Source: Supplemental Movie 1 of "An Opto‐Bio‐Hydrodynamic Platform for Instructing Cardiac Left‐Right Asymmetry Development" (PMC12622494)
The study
The authors aim a programmable 1064 nm near-infrared laser at the left-right organizer (Kupffer's vesicle) of living zebrafish embryos embedded in agarose, and test what it does to cilia, to the fluid flow in the vesicle and to later heart position.

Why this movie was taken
It belongs to the part on direct optical manipulation, where focused laser spots (optical traps) are placed on a chosen cilium. It appears to be transmitted-light greyscale imaging without fluorescence, in a single panel with black side borders; the microscope has a 60x water-immersion objective. The vesicle measures about 75 by 55 µm at the 8-somite stage, and its cilia average 6.5 µm long. An arrow labelled "Cilium" marks the target; printed text gives the laser state ("Laser off" in the first and last frames) and "Speed: X4", presumably playback speed. There is no clock or scale bar. Strain, exact stage, laser power and number of traps are not stated for this movie; no drug treatment is mentioned.

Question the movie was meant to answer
How does the marked cilium move with the laser off and on, and do any surrounding cilia behave differently?

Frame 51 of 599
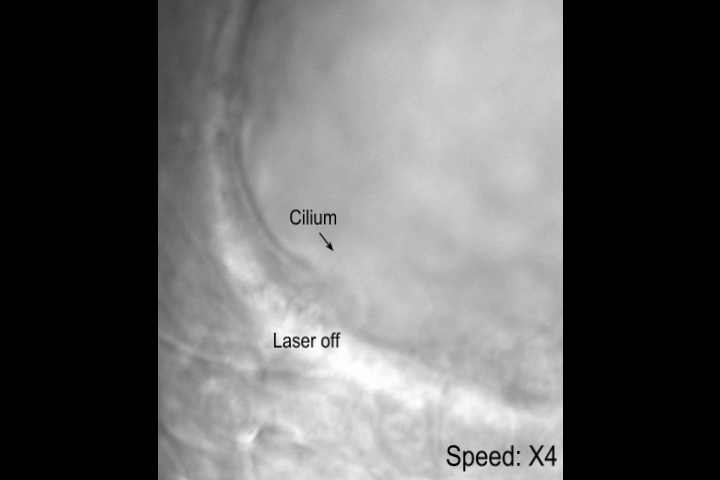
Kupffer's vesicle is the zebrafish left-right organizer, a fluid-filled sac whose epithelial cells each typically extend one cilium into the lumen. Other work shows that in motile cilia, dynein motors slide the axonemal microtubules and drive a tilted, rotary beat at tens of cycles per second. Together the cilia produce a directional flow, stronger on one side; cells sense it, probably through the Pkd2 calcium channel and the cilia themselves, and *dand5* falls on the left, which frees Nodal signalling there and later biases the heart's position.

The experiment asks whether a focused near-infrared trap can take hold of one cilium and override or alter its motor-driven motion while its neighbours carry on. Because the trap pulls on material of higher refractive index than the fluid, it needs no label, though local heating could also alter beating.

Now the laser is off, so this is the baseline. The lumen is open and inflated, bounded by a smooth, continuous curved epithelium with granular tissue outside it. The marked cilium projects from the wall into the fluid, but its shaft is barely resolved in transmitted light, being thin and probably moving. One still cannot show whether it or its neighbours are beating; the coming frames must establish that.

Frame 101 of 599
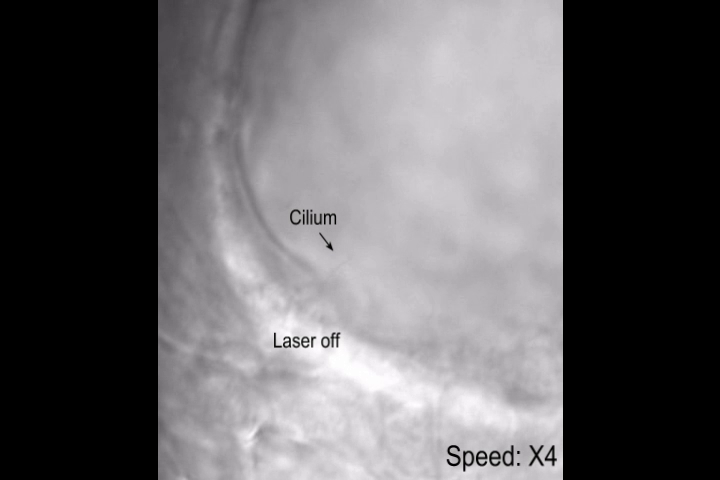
The marked cilium is beating, so the laser-off baseline is an active cilium. Its shaft springs from the epithelium as a thin, gently curved line and takes a new angle, or leaves focus, almost every frame: it lies low over the lining at frame 68, is gone soon after, stands steeper at frame 87 and points into the lumen again now. Its visible angle scatters by about 16 degrees around the mean. The vesicle wall hardly moves meanwhile, so embryo drift cannot explain this.

Dynein-driven rotation about a tilted axis fits best, because a shaft sweeping out a cone lies in the focal plane for only part of each turn. Wild-type vesicle cilia beat at about 34 cycles per second in other work [PMC5383854], so successive frames may sample different turns and give no frequency or direction.

A neighbouring cilium on the lower wall, farther along the lining from the target, also beats. Its shaft bends to one side and then the other between frames, over a range at least as wide. It provides an untrapped comparison for when the laser comes on.

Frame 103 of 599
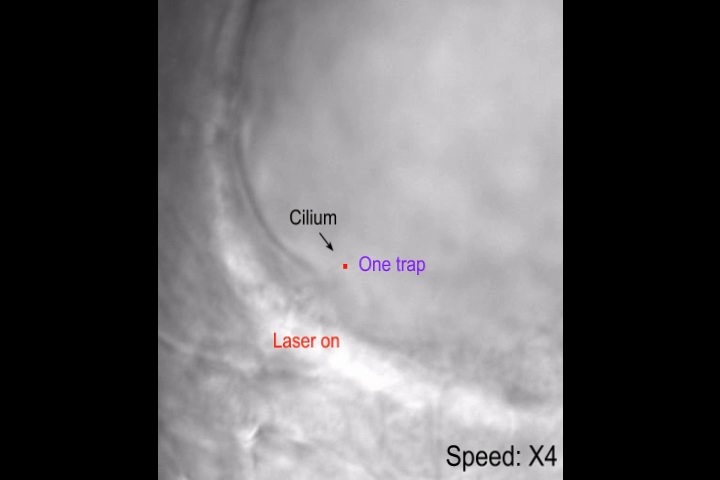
The marked cilium now has an outside force competing with its own motors: the laser has just come on, with a single trap in the lumen where the outer part of the shaft was faintly visible a moment ago. Near the tip, a trap has a long lever arm about the cilium's anchored base, so a small sideways pull, typically piconewtons in other optical-trap work, could oppose the bending that dynein produces. If the trap holds, the cilium should stall, pivot around the held point or beat through a smaller arc.

None of those outcomes can be read yet. The shaft cannot be made out in these first two laser-on frames, which could mean capture out of focus or simply the same fading seen at baseline; the trap marker also hides part of it. The neighbour on the lower wall keeps changing its bend across the switch, so turning the laser on does not stop it. The epithelium keeps its contour and the lumen stays open, with no visible immediate damage.

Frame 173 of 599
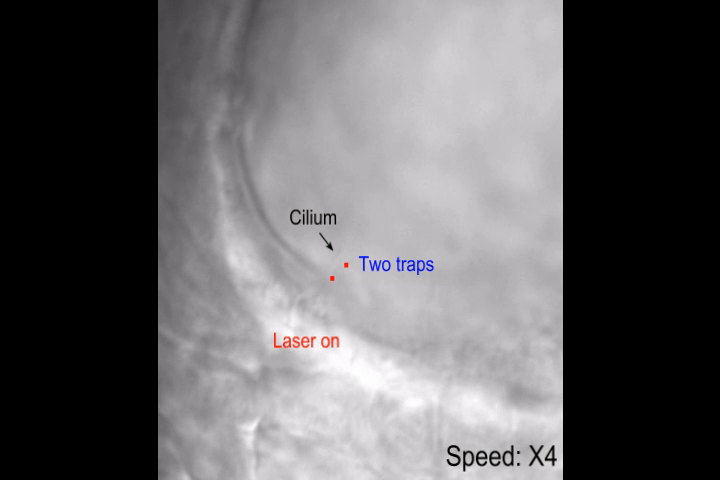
One trap did not stop the marked cilium. Through the single-trap period its shaft kept appearing at different angles, low beside the trap at frames 121 and 133 and steeper on the near side of it at frames 136 and 139, with an angular scatter of about 17 degrees, the same as at baseline. The region it sweeps is also about as large as before. A single point near the tip is therefore too weak, or too rarely met by the shaft, to overcome dynein-driven bending.

A second trap was added at frame 166, closer to the epithelium and roughly along the line the shaft took at baseline. One held point would let the shaft pivot and bend around it; two could also fix its orientation, so motion should fall further if both grip.

The neighbour on the lower wall keeps beating as before, over a similar range. The vesicle lining keeps its contour and the lumen stays open, with no visible heat damage, while tissue outside changes slightly in texture, probably through slow drift or cell movement.

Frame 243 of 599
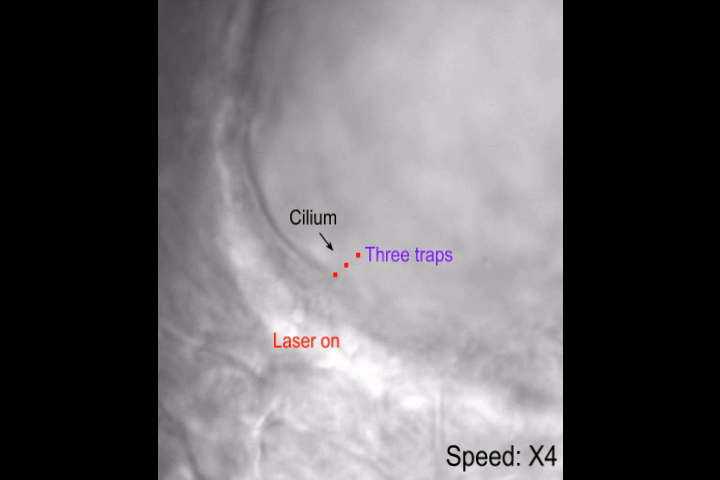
Two traps did not arrest the cilium either. The shaft still swung past them, now steep on the near side of the row as at frame 209, now lying nearer the lining as at frame 190, with the same scatter of about 16 degrees and a swept region close to the baseline size. Its inner part also swings, so the base is still free to pivot. The traps may lie to one side of much of the beat, since the shaft's traces centre a little to the upstream side of the trap row, nearer the arrow, rather than on it.

A third trap was added at frame 241, deeper in the lumen beyond the original outer trap, and the innermost was moved slightly outward. If all three grip, they would leave the axoneme little room to bend or rotate, although dynein could still be generating force within a held shaft.

The lower-wall neighbour beats on unchanged. The vesicle lining and the tissue outside creep in the same direction, so the embryo probably moves as a whole, which may be why the traps were rearranged. The lining stays continuous and the lumen open.

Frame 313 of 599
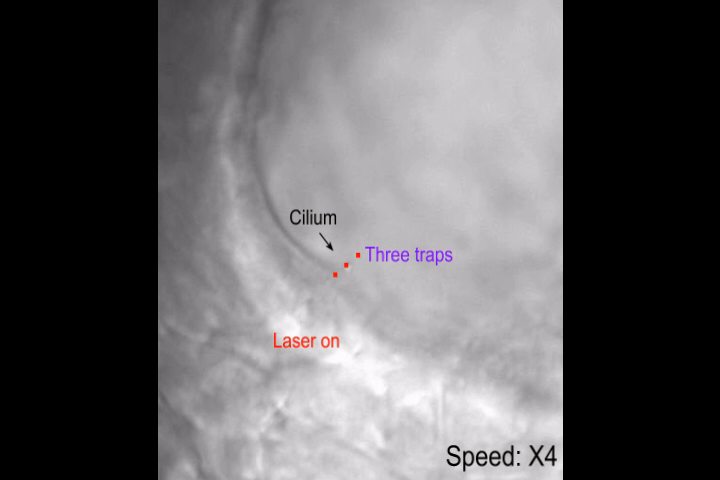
The cilium under three traps first keeps swinging and then sweeps a smaller region. To about frame 290 its shaft still changes angle between frames, with a scatter near 17 degrees, and passes above and below the middle trap; part of the small bright patch beside that trap is probably the shaft itself. From about frame 291 the region over which it flickers shrinks by roughly a third.

That reduction cannot yet be credited to the traps. Near frame 295 the vesicle lining and the cells outside it step toward the lumen, adding to a creep of about 0.4 of a trap spacing over the interval, and cell borders below the vesicle change sharpness, so the focal level has changed. The lower-wall neighbour, untouched by any trap, was beating vigorously until frame 290 and also looks weaker after the step. A shared change of focus explains both.

The movement looks like growth or relaxation of the embryo in the agarose rather than a pull by the traps, which should act only very locally. It carries the cilium's anchored base past fixed traps. The lining remains smooth and the lumen open, without visible heat injury.

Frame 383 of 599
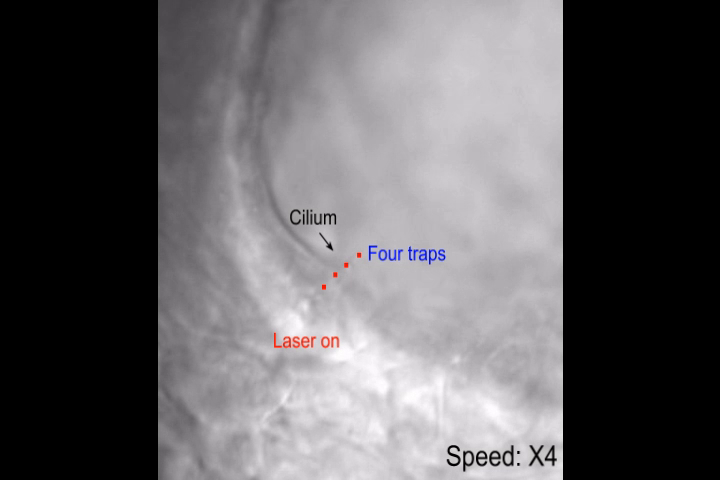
With a fourth trap, added at frame 316 at the epithelial end of the row, the cilium's beat narrows. For the first thirty frames or so its outer part still swings to the near side of the row, as around frames 337-340. From about frame 350 its traces keep close to the line of traps, the band it sweeps across the outer part of the row falls from about 1.2 trap spacings to 0.8, and clear changes of shaft angle become rare. The shaft still flickers, so it is restrained rather than frozen. Four points along its length probably stop the axoneme from pivoting, while dynein keeps producing small residual motion.

The new trap lies at or just outside the line of the vesicle lining, so it may act on the cilium's base or its cell rather than on free shaft.

Focus alone is a weaker explanation here but not excluded: the lining keeps creeping toward the lumen, and the lower-wall neighbour fades. Against it, two other moving spots, one inside the lining above the target and one in the lumen, become clearer and jump about between frames, probably cilia seen partly end-on and still beating. The lining is smooth, with no visible heat injury.

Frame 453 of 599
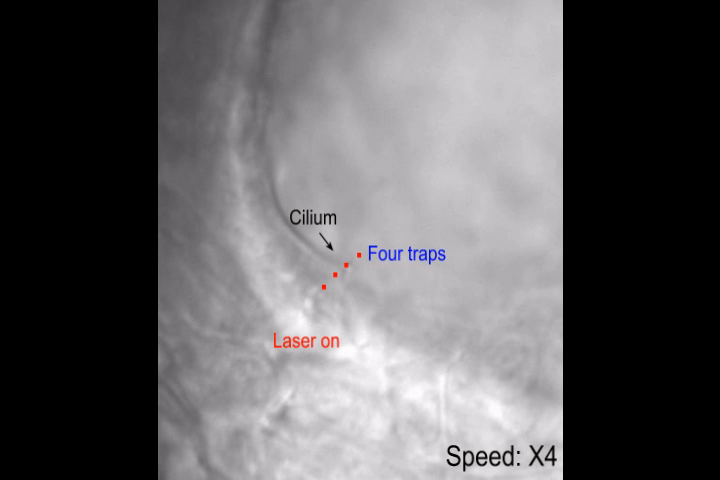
The cilium is now at its most restrained. Under the same four traps the band it sweeps across the outer part of the row shrinks to about half a trap spacing, and the region that flickers falls to at most a fifth of the baseline. Its shaft shows only as a thin trace running close to the row, changing contrast more than direction. That is what a largely held axoneme would give if dynein still drives small bends or slight movement through focus.

The cilia around it behave differently. A dark spot in the open lumen jumps to a new place nearly every frame, and a weaker one moves just inside the lining above the target. These are probably neighbours beating toward or away from the viewer, and their motion argues that the traps act locally rather than stopping cilia generally by heat.

The embryo keeps creeping, so the innermost traps may now lie over epithelium and only the outer ones reach free shaft. A rounded cell outline emerging below the vesicle shows that the movement includes depth. A short pale streak beside the lining stands still and is not one of the beating cilia; it could be an immotile cilium or a fixed fold. The lining remains smooth and the lumen open.

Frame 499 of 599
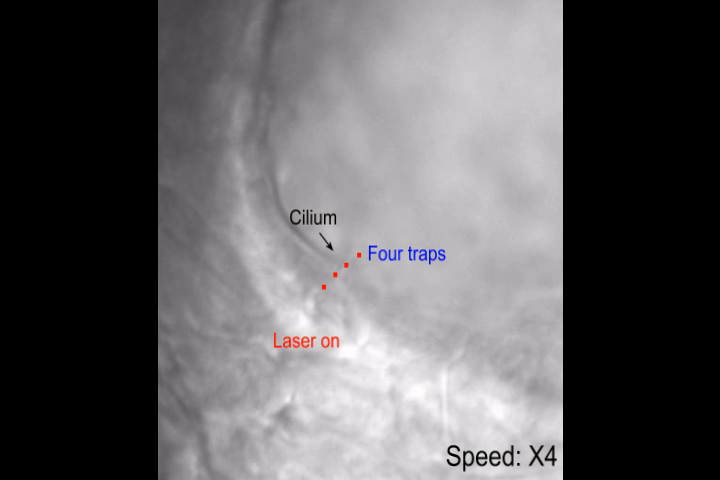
The cilium stays restrained under the same four traps. Its shaft can be glimpsed in single frames, for instance frames 477, 481 and 484, as a straight trace along the outer traps, within about 15 degrees of the row and scattered by only about 4 degrees, against about 16 at baseline. It still brightens and darkens from frame to frame, so some small bending or movement through focus continues: the traps hold its orientation without silencing it.

The neighbours beat on. The dark spot in the lumen still jumps about between frames, the one inside the lining grows more distinct, and a shaft near the lower wall can be glimpsed swinging. The loss of a wide beat is therefore peculiar to the trapped cilium.

The embryo keeps creeping toward the lumen, only a little more slowly than before, and the changing cell border below the vesicle suggests slow movement in depth as well. The base is thus still being carried past the fixed traps. The pale streak beside the lining moves only with the lining, which suits an immotile cilium, about a fifth of those in this organ in other work [PMC5608511], or a fixed fold. The lining remains smooth and the lumen open, without visible heat injury.

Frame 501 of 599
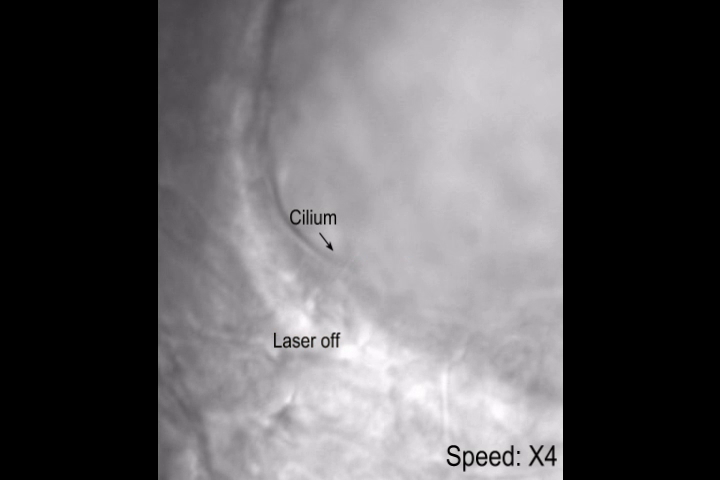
The marked cilium has just been released: the laser is off, all four traps are gone, and any motion from here depends on its own motors and the surrounding flow. A faint, thin line now crosses the end of the visible lining where the middle and outer traps lay, running roughly along their row. This may be the shaft still in the held orientation, or caught there during a beat. It is close to the noise, and video compression could leave a trace of the erased markers, so one frame does not prove that the traps had aligned it.

The epithelium and the cells outside it do not jump or recoil on release, which fits traps too weak and local to have been pulling on the tissue. No visible injury is left in the lining. The coming frames are the recovery test: renewed changes of shaft angle would suggest that dynein and the axoneme survived, whereas a persistently still shaft could mean heat damage.

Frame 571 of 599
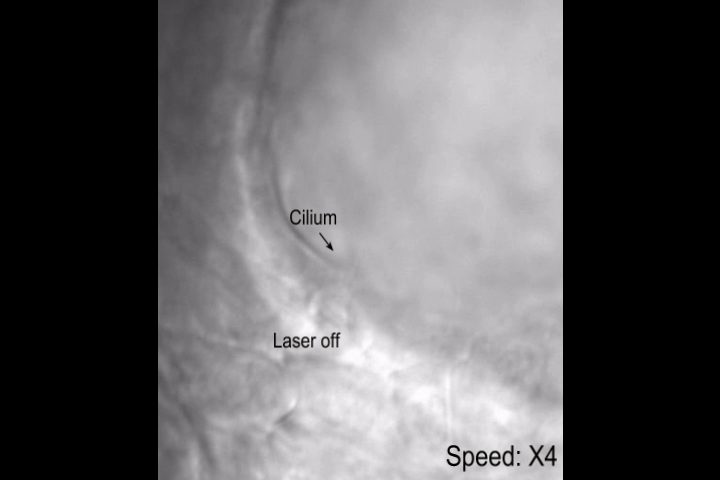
The freed cilium is beating again within a few frames of release. Its shaft is visible in nearly every frame and rarely keeps the same angle: steep at frame 502, inclined along the former trap row at 509, low over the lumen at 529 and steep again at 531. Its scatter is about 14 degrees, against about 4 under four traps and 16 at baseline, and the band it sweeps across the outer part of the row more than doubles at once. The embryo hardly shifts at the moment of release, so a change of focus does not explain this. The motors and axoneme survived the hold, and the restraint was optical and reversible.

The neighbours inside the lining and in the lumen carry on across the release; the lumen one fades after about frame 526 with no laser change, so focus is the likelier cause.

Between about frames 545 and 563 lining and outside tissue jolt together, one way and then farther back, by up to 0.4 of a trap spacing. The laser is off, so this is movement of the embryo or its mount, not trapping. The pale streak moves only with the lining, again favouring a fixed structure. The lining stays continuous and the lumen open, with no delayed injury visible.

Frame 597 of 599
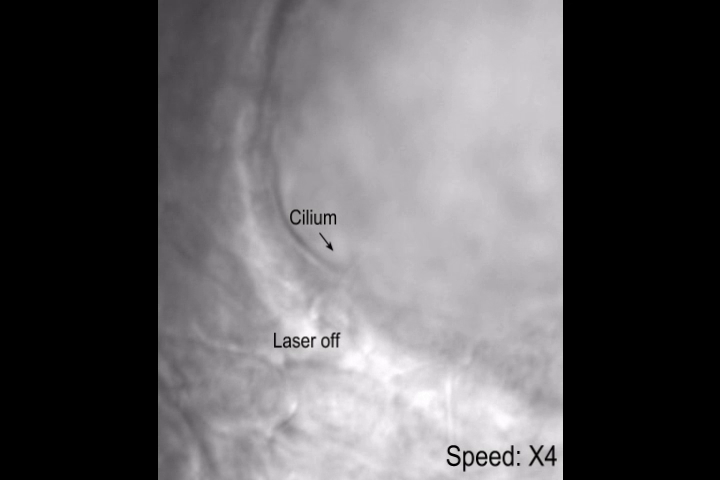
The freed cilium keeps beating. Beyond the visible end of the vesicle lining its shaft can be picked out in almost every frame and changes angle and curvature between them: slanting into the lumen at frame 576, bent and darker at 577 and 585, low at 587, steep at 595 and inclined now. The scatter is about 12 degrees, near the baseline value. The lining and neighbouring cells slip together by only about a fifth of a trap spacing, too little and too uniform to rotate a shaft. The strong curvature suggests active bending by dynein rather than passive swaying.

The arc has therefore recovered almost to its starting width, and the restraint left no lasting block. Whether beat frequency and direction are also restored cannot be told, because the cilium can complete one or more turns between frames.

The spot inside the lining still moves, so at least one neighbour is beating too; the lower-wall and lumen neighbours are no longer distinct after the embryo's shifts. The lining remains continuous and the lumen open, with no visible late injury; an effect on flow or *dand5* cannot be judged.

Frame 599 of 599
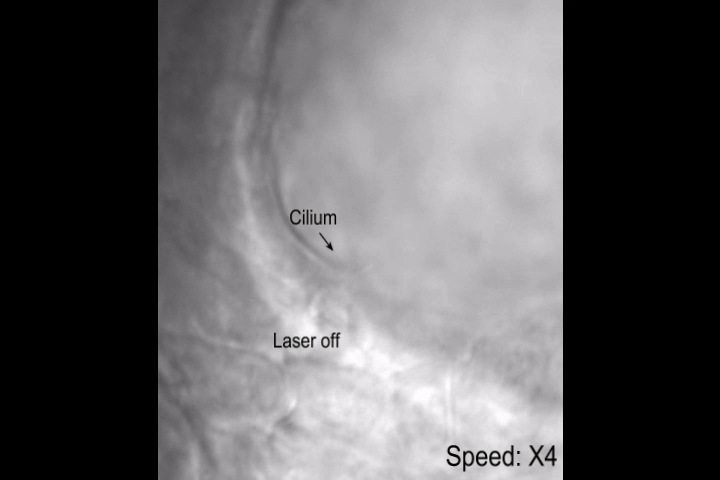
The freed cilium is still beating as the movie ends. Over three consecutive frames its shaft goes from an inclined pale line at frame 597 to a darker, steep line nearer the epithelium at 598, then to a faint line at a shallow angle into the lumen. The whole field shifts in the last two steps, lining and cell borders together, by about a fifth of a trap spacing in all. A uniform shift like that cannot turn the shaft, so the change of angle is the cilium's own, although a small change of focus may alter how dark it looks. Dynein-driven rotation remains the best explanation.

Beating at about 34 cycles per second, as measured in wild-type vesicles [PMC5383854], could complete one or more turns between frames, so these positions give no frequency or direction.

The marked cilium thus beats with the laser off before and after, swings almost freely under one or two traps, and is held close to the trap row under four, while other cilia keep moving.

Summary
Kupffer's vesicle is a fluid-filled sac whose motile cilia, driven by dynein, generate the directional flow that sets left-right asymmetry. With the laser off (to frame 101) the marked cilium beats: its shaft changes angle almost every frame, with a scatter of about 16 degrees. Traps then load it in steps: one from frame 102, two from 166, three from 241 and four from 316 to 500. One or two traps leave the beat almost unchanged. Under three the swept region shrinks only after an embryo shift near frame 295, so focus may explain it. Under four the beat narrows from about frame 350 until the shaft lies close to the trap row, with a scatter of about 4 degrees in the few frames where it can be measured and a swept region at most a fifth of the baseline. Small residual motion remains. On release (frame 501) a wide beat returns within a few frames and lasts to the end.

Meanwhile the vesicle lining crept toward the lumen and the focal level changed, and the embryo jolted between about frames 545 and 563. The lining stayed continuous and the lumen open. There is no clock, so times are frame numbers, with playback labelled X4.

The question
With the laser off the marked cilium beats freely, before and after trapping. With the laser on the effect depends on the number of traps: one or two do not arrest it, three are uncertain, and four largely hold its orientation without abolishing all movement. The restraint is reversible, since the beat widens at release while the embryo hardly moves. The surrounding cilia behave differently. A lower-wall neighbour beats through the one-, two- and early three-trap periods and later fades, probably through focus. Two other moving spots, inside the lining and in the lumen, become clear after about frame 300 and keep moving through the four-trap period; they are probably cilia seen partly end-on. Beat frequency and direction cannot be read, because a cilium may complete one or more turns between frames.

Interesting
1. Restraint appears only with several traps. One point lets the shaft pivot and bend past it, whereas four along its length seem to fix its direction (fairly confident for four; three is confounded by focus, and drift of the base changed which traps met free shaft). Repeating the series in random order, with focus held on the lining and with off-target traps, would separate number, alignment and time.

2. The held shaft still flickers in contrast. Dynein is probably still working against the traps, producing small bends or motion through focus (moderate confidence). High-speed imaging of a trapped cilium, compared with a trapped immotile cilium, would show whether the beat continues at reduced amplitude.

3. A pale streak beside the lining, clear from late in frames 383–453, moves only with the lining while a spot just beside it keeps jumping. It could be an immotile, possibly sensory, cilium or a membrane fold (low confidence). Arl13b-GFP with a membrane marker would tell.

4. Tissue regions drift unequally: between frames 51 and 501 the lining moves clearly farther toward the lumen than a vertical border below the lower wall. The vesicle may be changing shape, or focus may be passing to another level of its curved wall. Repeated z-stacks of membrane-labelled embryos, with and without the laser, would separate these.

